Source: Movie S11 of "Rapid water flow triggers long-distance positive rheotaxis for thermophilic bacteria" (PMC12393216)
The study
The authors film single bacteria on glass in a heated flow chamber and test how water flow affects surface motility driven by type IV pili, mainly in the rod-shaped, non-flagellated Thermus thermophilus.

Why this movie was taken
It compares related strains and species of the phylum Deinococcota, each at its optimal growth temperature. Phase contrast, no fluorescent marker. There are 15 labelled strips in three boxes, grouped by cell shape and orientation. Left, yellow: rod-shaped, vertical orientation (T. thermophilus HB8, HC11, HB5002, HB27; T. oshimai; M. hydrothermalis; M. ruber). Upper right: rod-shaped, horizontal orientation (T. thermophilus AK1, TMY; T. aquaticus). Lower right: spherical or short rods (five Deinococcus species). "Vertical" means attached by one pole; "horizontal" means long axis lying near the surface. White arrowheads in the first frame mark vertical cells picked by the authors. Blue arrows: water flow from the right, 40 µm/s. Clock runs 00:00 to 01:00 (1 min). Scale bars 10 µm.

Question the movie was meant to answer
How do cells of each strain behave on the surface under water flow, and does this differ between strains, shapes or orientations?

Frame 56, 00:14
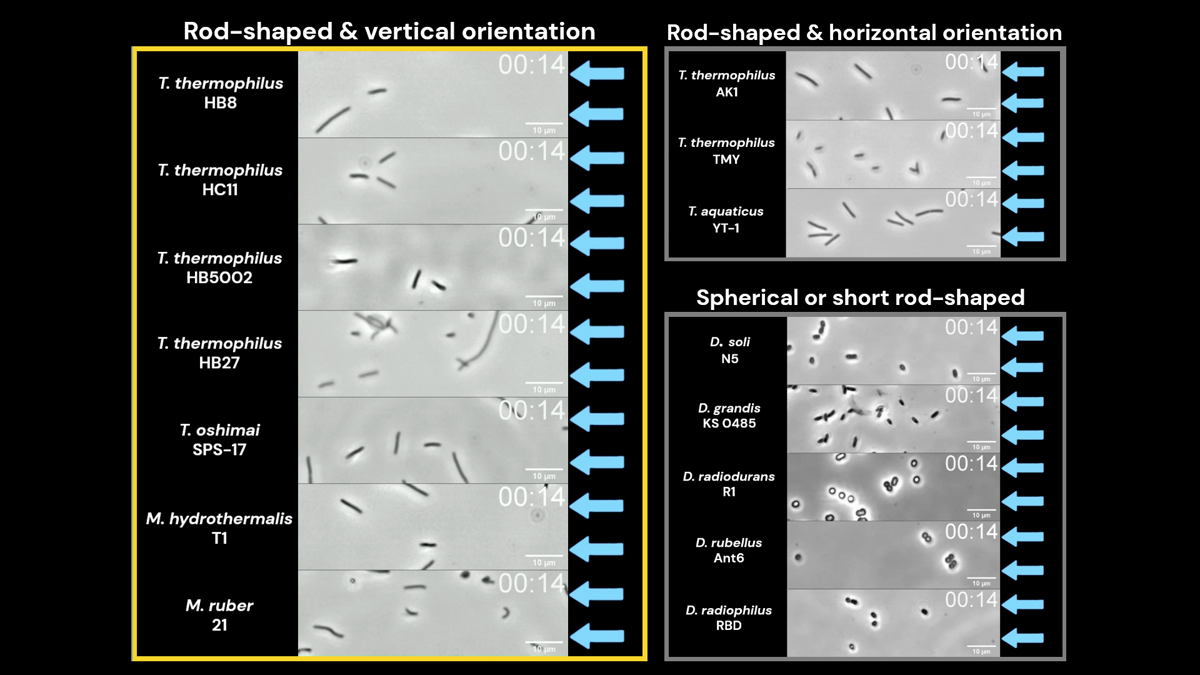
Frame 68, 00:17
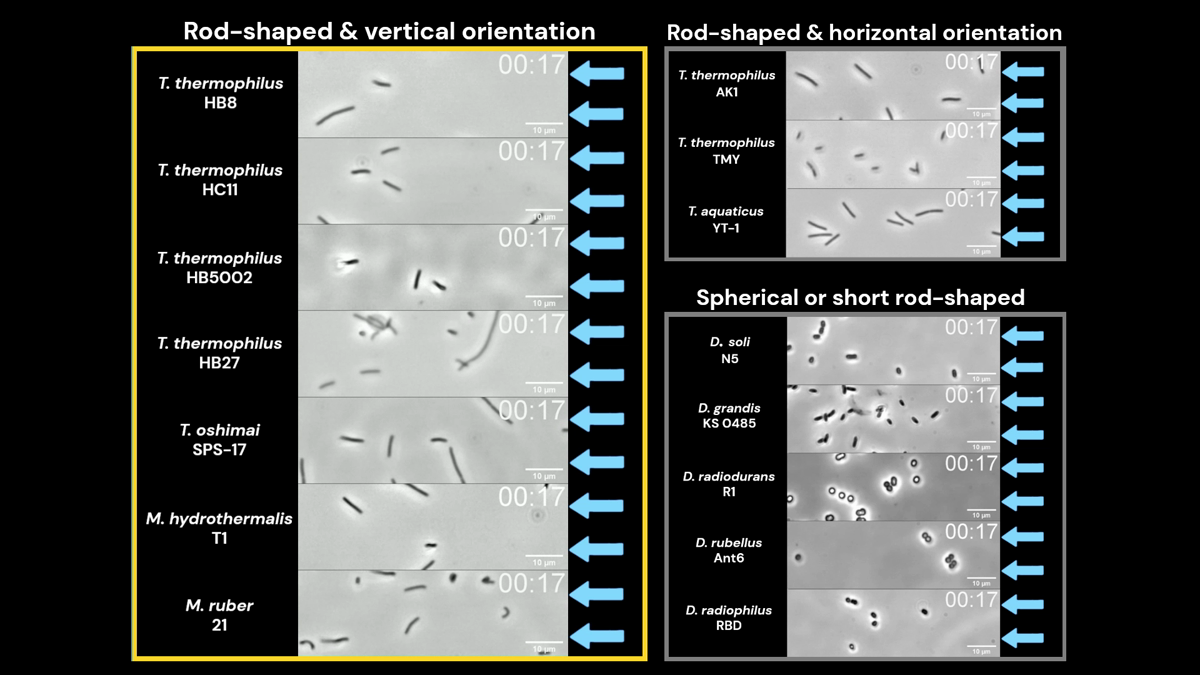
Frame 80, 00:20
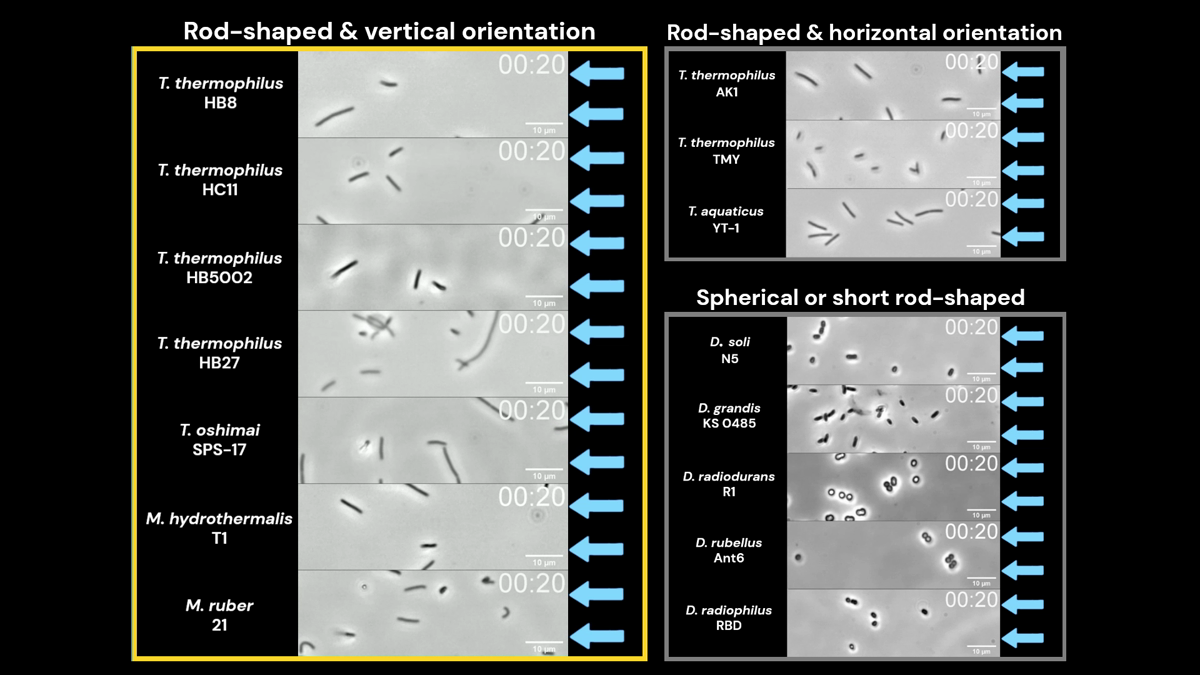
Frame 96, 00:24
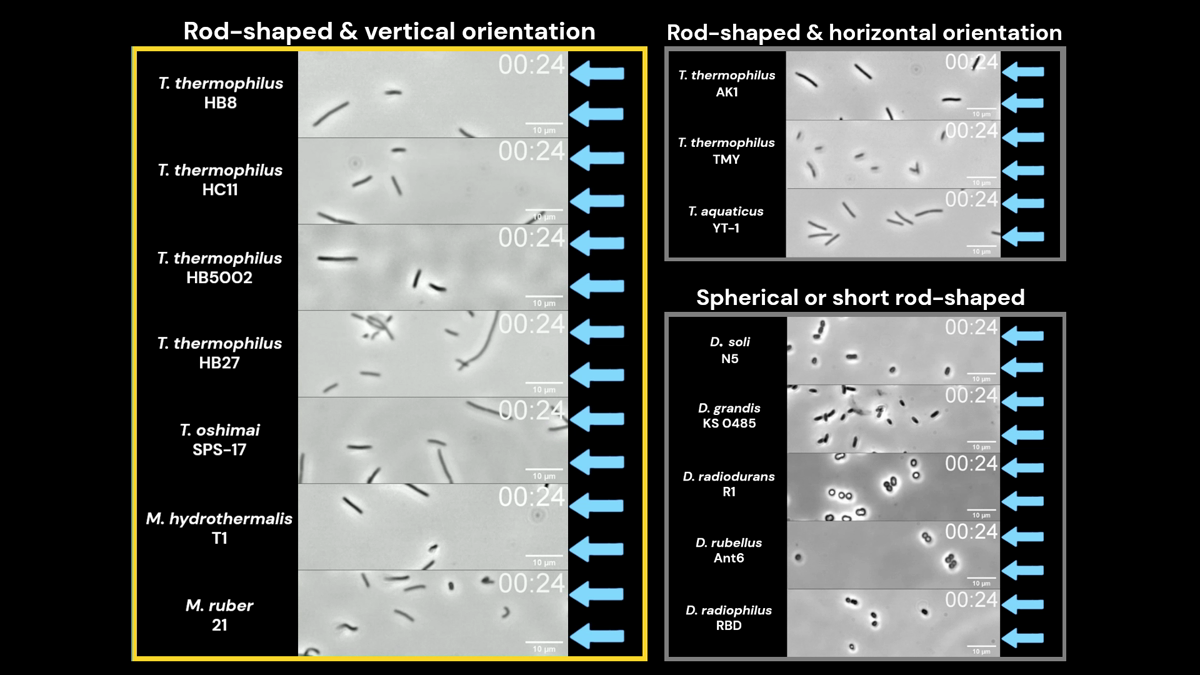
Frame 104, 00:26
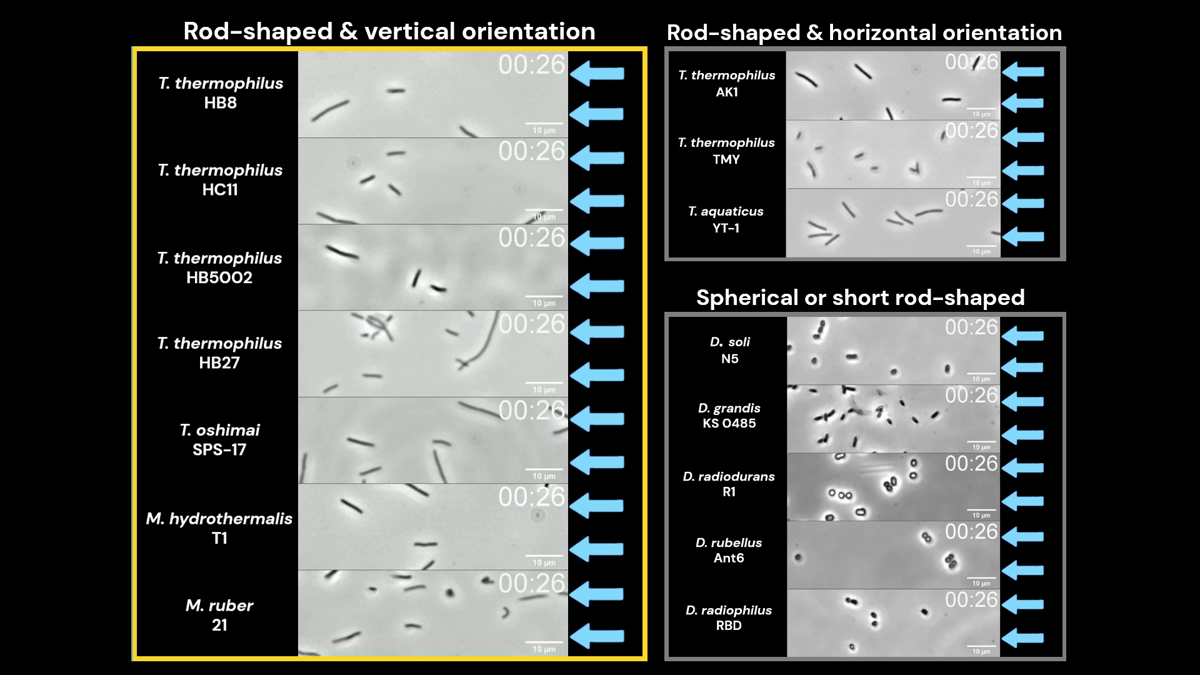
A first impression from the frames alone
A reared M. ruber cell seems to step upstream while still end-on. Seen: this cell flips between compact or pale and lying-out forms from about 00:12 to 00:26. The sites it occupies when compact lie progressively farther upstream. Between 00:20 and 00:22 it is a pale spot in both sampled frames, yet the spot has moved roughly 1 µm upstream. Inference: there may be two ways to climb, walking on one pole while upright and being drawn upstream while lying down. Upright progress would need pili at the attached pole to reach ahead and retract without the body acting as a trailing lever. The pale halo is read as the end-on posture; depth was not measured.

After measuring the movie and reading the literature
Standing bacterium shifts upstream between one-second snapshots
One hot-spring bacterium seen end-on in successive one-second snapshots sat slightly farther upstream in most of them, but the movie is too slow to show that it stayed upright while moving, and similar end-on shifts in other movies had no upstream preference.

Said first: whether the body stays upright during a step cannot be tested here, because the movie holds one real image per second and no height signal. The test that could be run elsewhere, for an upstream bias of end-on steps, came out against it: 5 of 12 strict pairs upstream in wild-type HB8 under flow.

What is seen concerns one M. ruber cell. It alternates between a lying rod of about 5 µm and a compact, sometimes ring-like image while moving 15 µm upstream in 52 s. Between 20 s and 22 s the ring shifts 0.77 µm upstream and 0.54 µm sideways, well above the noise: 0.02 µm per step for a fixed cell and at most 0.14 µm for immobile end-on mutants. The unsampled frame at 21 s is a slightly tilted oval. Of six adjacent compact pairs, four go clearly upstream, one not at all and one back; only two are ring-to-ring, both upstream.

A mere lean over a fixed pole is unlikely, since the rings stay small and the cell does not return, but lean was not measured. So the attached pole probably moved. How it moved is inference. Compact and lying steps are alike in size, so two separate ways of climbing are not supported. Lying-to-compact transitions were upstream in 7 of 7 cases and all eight larger backslips ended lying or strongly tilted, as if a retracting pilus pulls the pole forward and raises the body. That pattern was weak or absent in nine other tracked cells and partly reflects tracking bias.

End-on relocation also occurs without flow in M. ruber (4 of 4 pairs, no upstream bias) and nearly vanishes in compact pilT mutants of HB8. It is not universal: seven compact pairs in the HB27 strip hardly move. Ordinary pilus-driven flapping therefore explains the snapshots best. The paper's simulated tilt angles, clustered near lying and near upright (Fig. 4G), agree.

The paper reports upstream migration of vertical cells, flapping and M. ruber rheotaxis, but not steps by momentary posture. Its supplementary figure images could not be shown. Upright, pilus-driven walking against flow with half-micron steps is already published for Caulobacter. What remains is one more possible instance, in one cell, awaiting faster imaging.

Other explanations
(1) Body stays upright during an upstream step: about 17%. For: 2 of 2 ring-to-ring pairs upstream; four compact frames in a row at 20-23 s. Against: 1-s sampling; HB8 pili retract at about 3 µm/s (Fig. 4D); P. aeruginosa one-pole cells had about 75% chance of switching to walking within 0.1 s; no upstream bias in S5 (5/12) or S10 (1/4, no flow).

(2) Lean of a defocused body over a fixed pole as the full cause: about 5%. Against: roughly ±10° opposite leans needed (inference), rings stay 1.45-1.75 µm wide, the cell does not return, ΔpilT2 rings jump at most 0.14 µm. Lean was not measured, and may supply 0.1-0.4 µm (estimate).

(3) Drift or encoding: excluded by the fixed cell and frame timing.

(4) Identity swap: possible only at the large backslips (26>27, 52>53 s); the cell is isolated at 20-22 s.

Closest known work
Nearest: PMC6581867 (Caulobacter Tad pili; passages opened). Same: pili stand cells upright and drive walking-like moves against flow, steps up to 500 nm, about 300 nm/s, repeated standing up during movement. Differs: Tad pili, swarmer cells, slower. Left as new: only that one M. ruber cell gives similar snapshots.

PMC5515259 (P. aeruginosa; passages opened): one-pole cells alternate tilted crawling and near-90° walking; not about flow.

PMC12024867 (review by two of the source authors; passages opened): vertical, flapping, flow-aligned scheme for T. thermophilus.

Gibiansky 2010 ('walk upright'): title seen in reference lists only. PMC3072661: unavailable.

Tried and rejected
Against my reading or unusable, all reported: (a) HB27 compact pairs under flow hardly move, 7 pairs. (b) A loose compactness cut in S5 WT gave an upstream bias (+0.31 ± 0.10 µm, n=46); the strict cut removed it (-0.03 ± 0.14, n=12). The result depends on the cut, and the strict sample is small. (c) Advance-on-rising coupling in the focal cell (r=-0.52) was not general: nine other tracked cells gave rho +0.10 to -0.38, and a nearly stationary M. hydrothermalis cell -0.38, so tracking bias contributes. (d) Pole and centroid estimates disagree at 20>21 s (+0.28 vs 0.00 µm) and 21>22 s (+0.28 vs +0.73 µm). (e) The first S10 segmentation failed, redone. (f) The lower M. ruber cell was tracked in 31 of 53 frames, no compact pairs. (g) A round dark object in the strip was tracked; net -0.8 µm, not a rod, set aside.

